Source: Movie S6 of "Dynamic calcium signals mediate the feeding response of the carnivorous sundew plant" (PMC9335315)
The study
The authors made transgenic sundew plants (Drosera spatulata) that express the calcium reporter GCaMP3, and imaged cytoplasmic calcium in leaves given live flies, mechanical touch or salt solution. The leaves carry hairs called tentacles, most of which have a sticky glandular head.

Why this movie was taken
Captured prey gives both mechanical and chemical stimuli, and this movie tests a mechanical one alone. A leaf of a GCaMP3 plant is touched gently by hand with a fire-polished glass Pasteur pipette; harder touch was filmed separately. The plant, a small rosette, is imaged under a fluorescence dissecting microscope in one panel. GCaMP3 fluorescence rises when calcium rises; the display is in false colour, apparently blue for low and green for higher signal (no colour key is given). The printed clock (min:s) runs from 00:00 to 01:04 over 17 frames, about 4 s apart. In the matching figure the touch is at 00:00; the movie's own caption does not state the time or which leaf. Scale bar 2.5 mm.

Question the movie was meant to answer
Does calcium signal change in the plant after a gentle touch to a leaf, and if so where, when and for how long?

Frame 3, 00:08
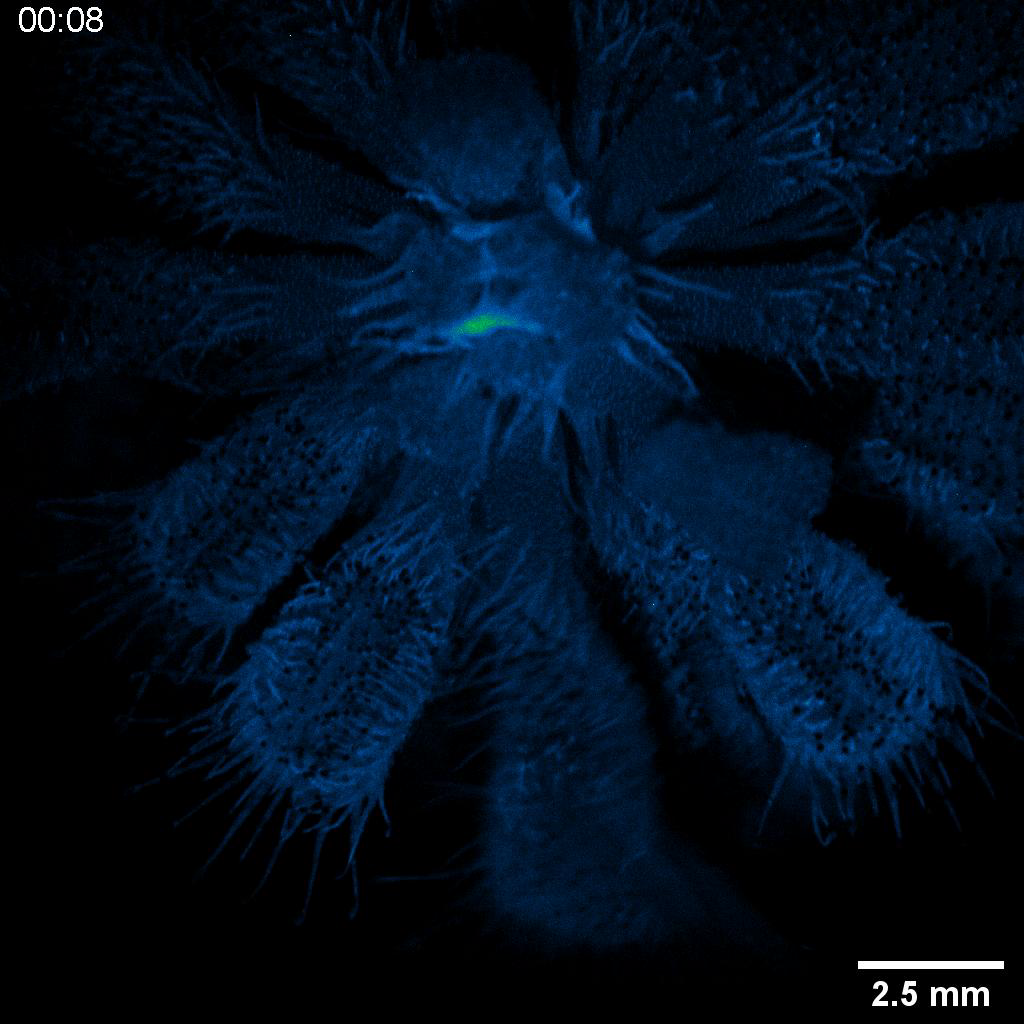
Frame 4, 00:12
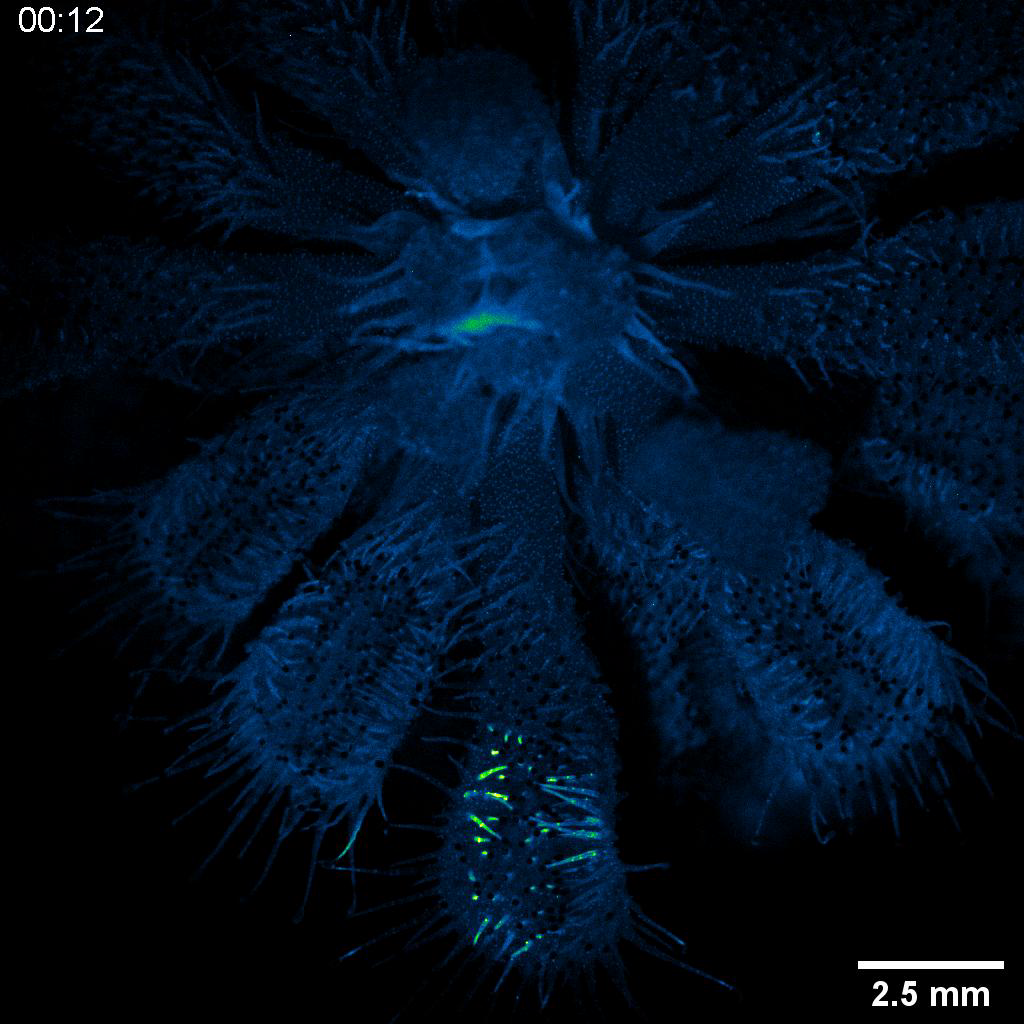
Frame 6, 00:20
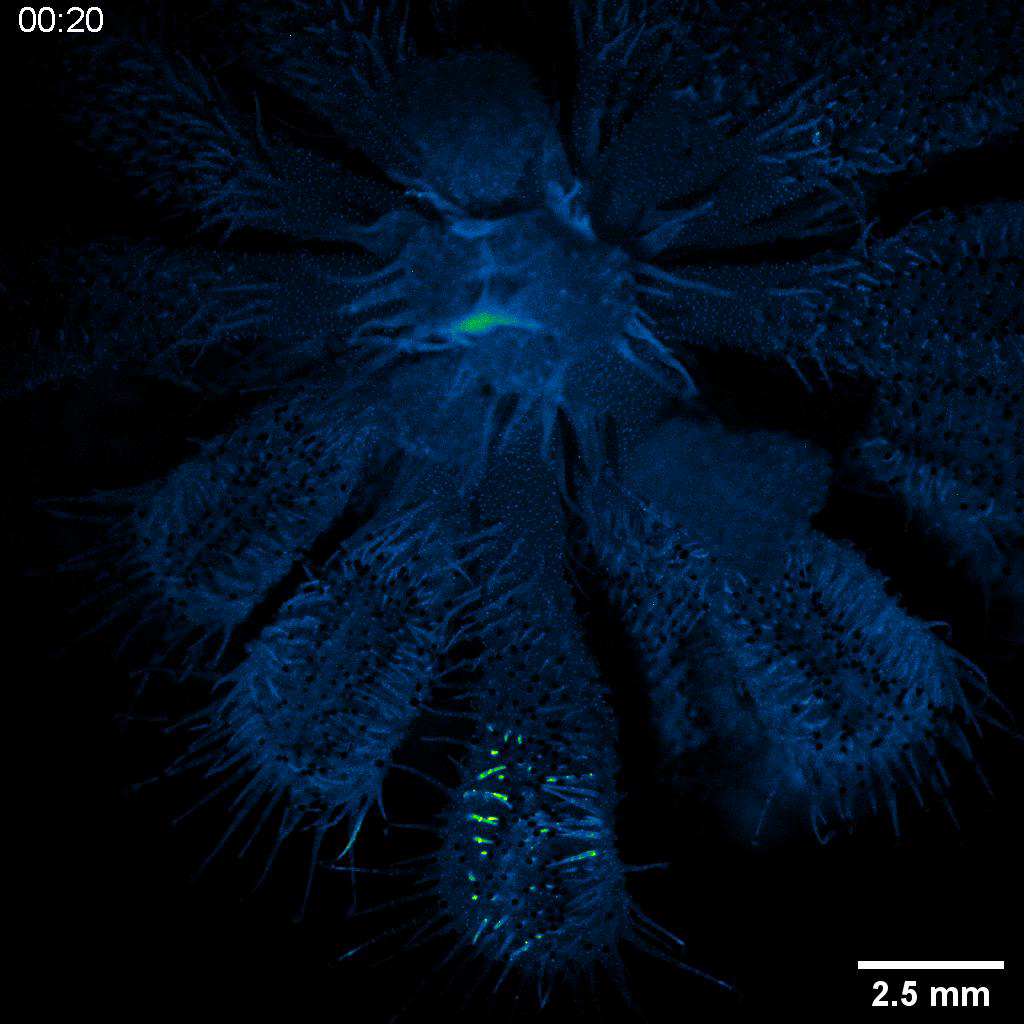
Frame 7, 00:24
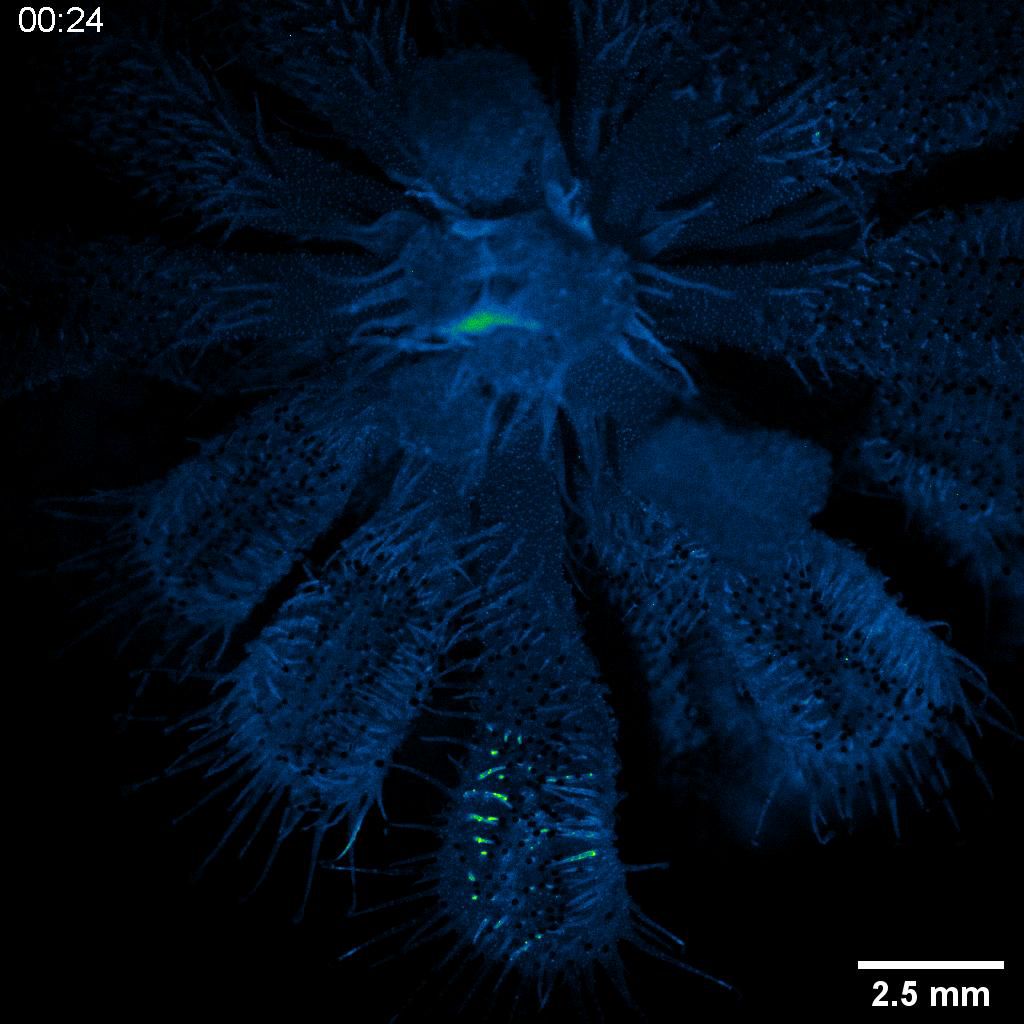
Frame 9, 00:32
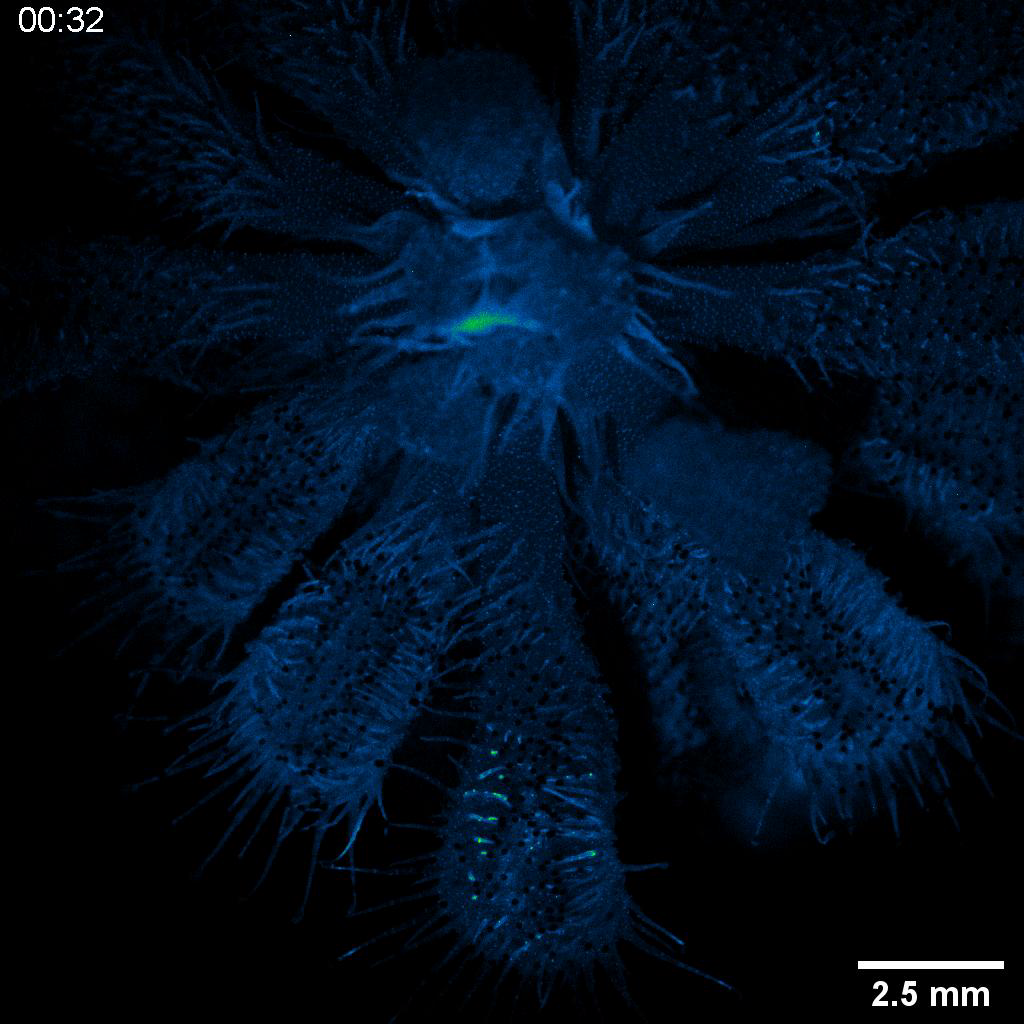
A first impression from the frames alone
The blade keeps gaining calcium as the tentacle stalks lose it, and only around the responding tentacles. Seen: the blade is modestly raised at 00:12, reaches about twice rest by 00:20 to 00:24 while many stalks dim, then falls slowly. The basal blade and petiole stay low. The opposite time courses argue against scattered light from stalks. Known: other work finds that touch-evoked action potentials stop at the stalk base. Inference: a slower signal could cross from stalk base to blade without an action potential, for example by diffusion, cell-to-cell calcium release or pressure change. Alternatively the glass strained the blade directly and its cells respond more slowly.

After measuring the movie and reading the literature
One blade patch brightens after gentle leaf touch
In the one gently touched sundew leaf filmed, most of the blade dims along with its hairs, but a single small midline patch, possibly where the glass pressed, keeps brightening for about 8 more seconds, and part of the reported blade-wide rise is a brief lighting change.

This rests on one leaf and one touch. The tests that would settle cause (pressing bare blade, deflecting one head, faster imaging) cannot be run here, and the nearest stand-in, single bent tentacles in Movie S5, is ambiguous.

The first reader saw the blade gain signal while tentacle stalks lost it. The pixels support less. Stalks are brightest in the first sharp frame after the touch (00:12) and fade at once (91 to 74 by 00:20, rest 22); 28 of 34 are dimmer by 00:20. Most of the lower blade also falls: 19 at rest, 22.9, then 22.0. Only one midline patch, about 0.8 by 1.8 mm and 7.8% of measured blade, does the opposite: 15.5, 22.9, 33.0, then down to about 25.5. It appears as one main component at every threshold tried, with almost no false pixels in untouched basal blade. Its rise against fading stalks excludes stalk glare there, as the reader argued.

Two parts fail. At 00:24-00:28 the right-hand sides of many leaves, touched or not, step up and drop back at 00:32: a lighting change that inflates the apparent blade peak. And the gain is not found around responding tentacles generally: only 5 of 33 stalk components have late-rising blade beside them.

Direct strain at the pipette contact is my leading cause (about 50%). The patch lies in or beside the area where tentacle heads were most rearranged, and it rises together, without a gradient from responding stalks, though 4 s sampling makes that a weak test. Hard touch on the same plant lights blade in its first frame, towards the tentacles engaged that time; overlap with this patch is only twofold over chance.

Evidence against: the contact was never seen. The patch softens slightly as it brightens and never returns to rest, so relaxation or focus remains possible. In S5 the blade does rise slowly, field-wide and more strongly away from the bent tentacles, so it is not a clean negative. Four of 11 responding tentacle spots near the patch also rise late, so waves from short central tentacles are a real rival. Such rings are seen under flies at about 2 um/s, one pixel in 8 s, so many would have to merge.

The paper says gentle touch resembles prey but shows one light-touch frame, before the patch develops. Hair-then-blade calcium is also known in Arabidopsis. What remains new is one unexplained local patch.

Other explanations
1. Calcium waves leaving bases of short tentacles in or beside the patch. About 25%. For: S3 and S4 show stalk peak, then an expanding base ring while the stalk dims; 11 responding components lie within 100 um of the patch, and 4 of them are themselves brighter at f6 than f4 (55 to 71, 66 to 67, 58 to 61, 54 to 60), so centre tentacles and blade may be late together. Against: fly rings run at about 2 um/s (about 1.2-3; Fig. 1C), about 1 pixel in 8 s, while the patch covers about 0.8 x 1.8 mm; 28 of 33 stalk components have no such blade signal.

2. Relaxation, focus, tilt or wet mucilage at the pressed midline. About 20%. For: softening, a lasting offset (25.5 against 15.5) and rearranged tentacles. Against: rise then fall in a leaf moving under 0.4 px.

3. Illumination change. Near certain for the f7-f8 right-side step; does not explain f5-f6, when basal blade and other leaves fade.

4. Glare from stalks. May explain much of the f4 blade rise (6.8 within 100 um, 0.9 beyond 450 um); not the patch, which gains while most stalks fade.

5. Diffusion or pressure from stalk base to blade (the first reader's idea). About 5%: no gradient, nothing beside most active stalks.

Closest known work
Nearest: PMC9335315 (source, opened): stalk calcium followed by slow blade waves from the base under a fly. Same order; differs in stimulus, in speed and in ring against a single patch. What is left as new: one unringed midline patch in one leaf after gentle touch.

PMC8904797 (opened, passages): brushing or flicking Arabidopsis trichomes gives a rapid rise at the trichome base, then concentric calcium waves at 1.0 um/s. Same hair-then-blade order; other species, far slower.

PMC10511701 (opened, passages): touch-induced calcium starts in leaf-tip trichomes and spreads towards the petiole in Arabidopsis.

PMC10181276 (opened, passages): in Drosera, action potentials reach the tentacle base 'but not the trap tissue' in sense; supports the first reader's background; no calcium imaging.

PMC8857258 (search listing only): touch-evoked calcium and electrical signals from Venus flytrap trigger hairs.

Searches returned no report of sundew blade calcium at a contact site.

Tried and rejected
Whole-blade late rise: rejected (7.8% of pixels). Late rise around responding tentacles generally: rejected (5 of 33 components). Spreading front in the patch: none seen at 4 s sampling. S5 as a clean negative control: my first two-box reading (flat) was too favourable; ring analysis shows a slow field-wide rise, larger far from the bent tentacles, so it is withdrawn as support. S7 overlap: only twofold over chance, weak. S2 difference maps: rejected, fly covered that area in the reference frame. S3 fixed boxes were partly misplaced; difference maps show the ring.

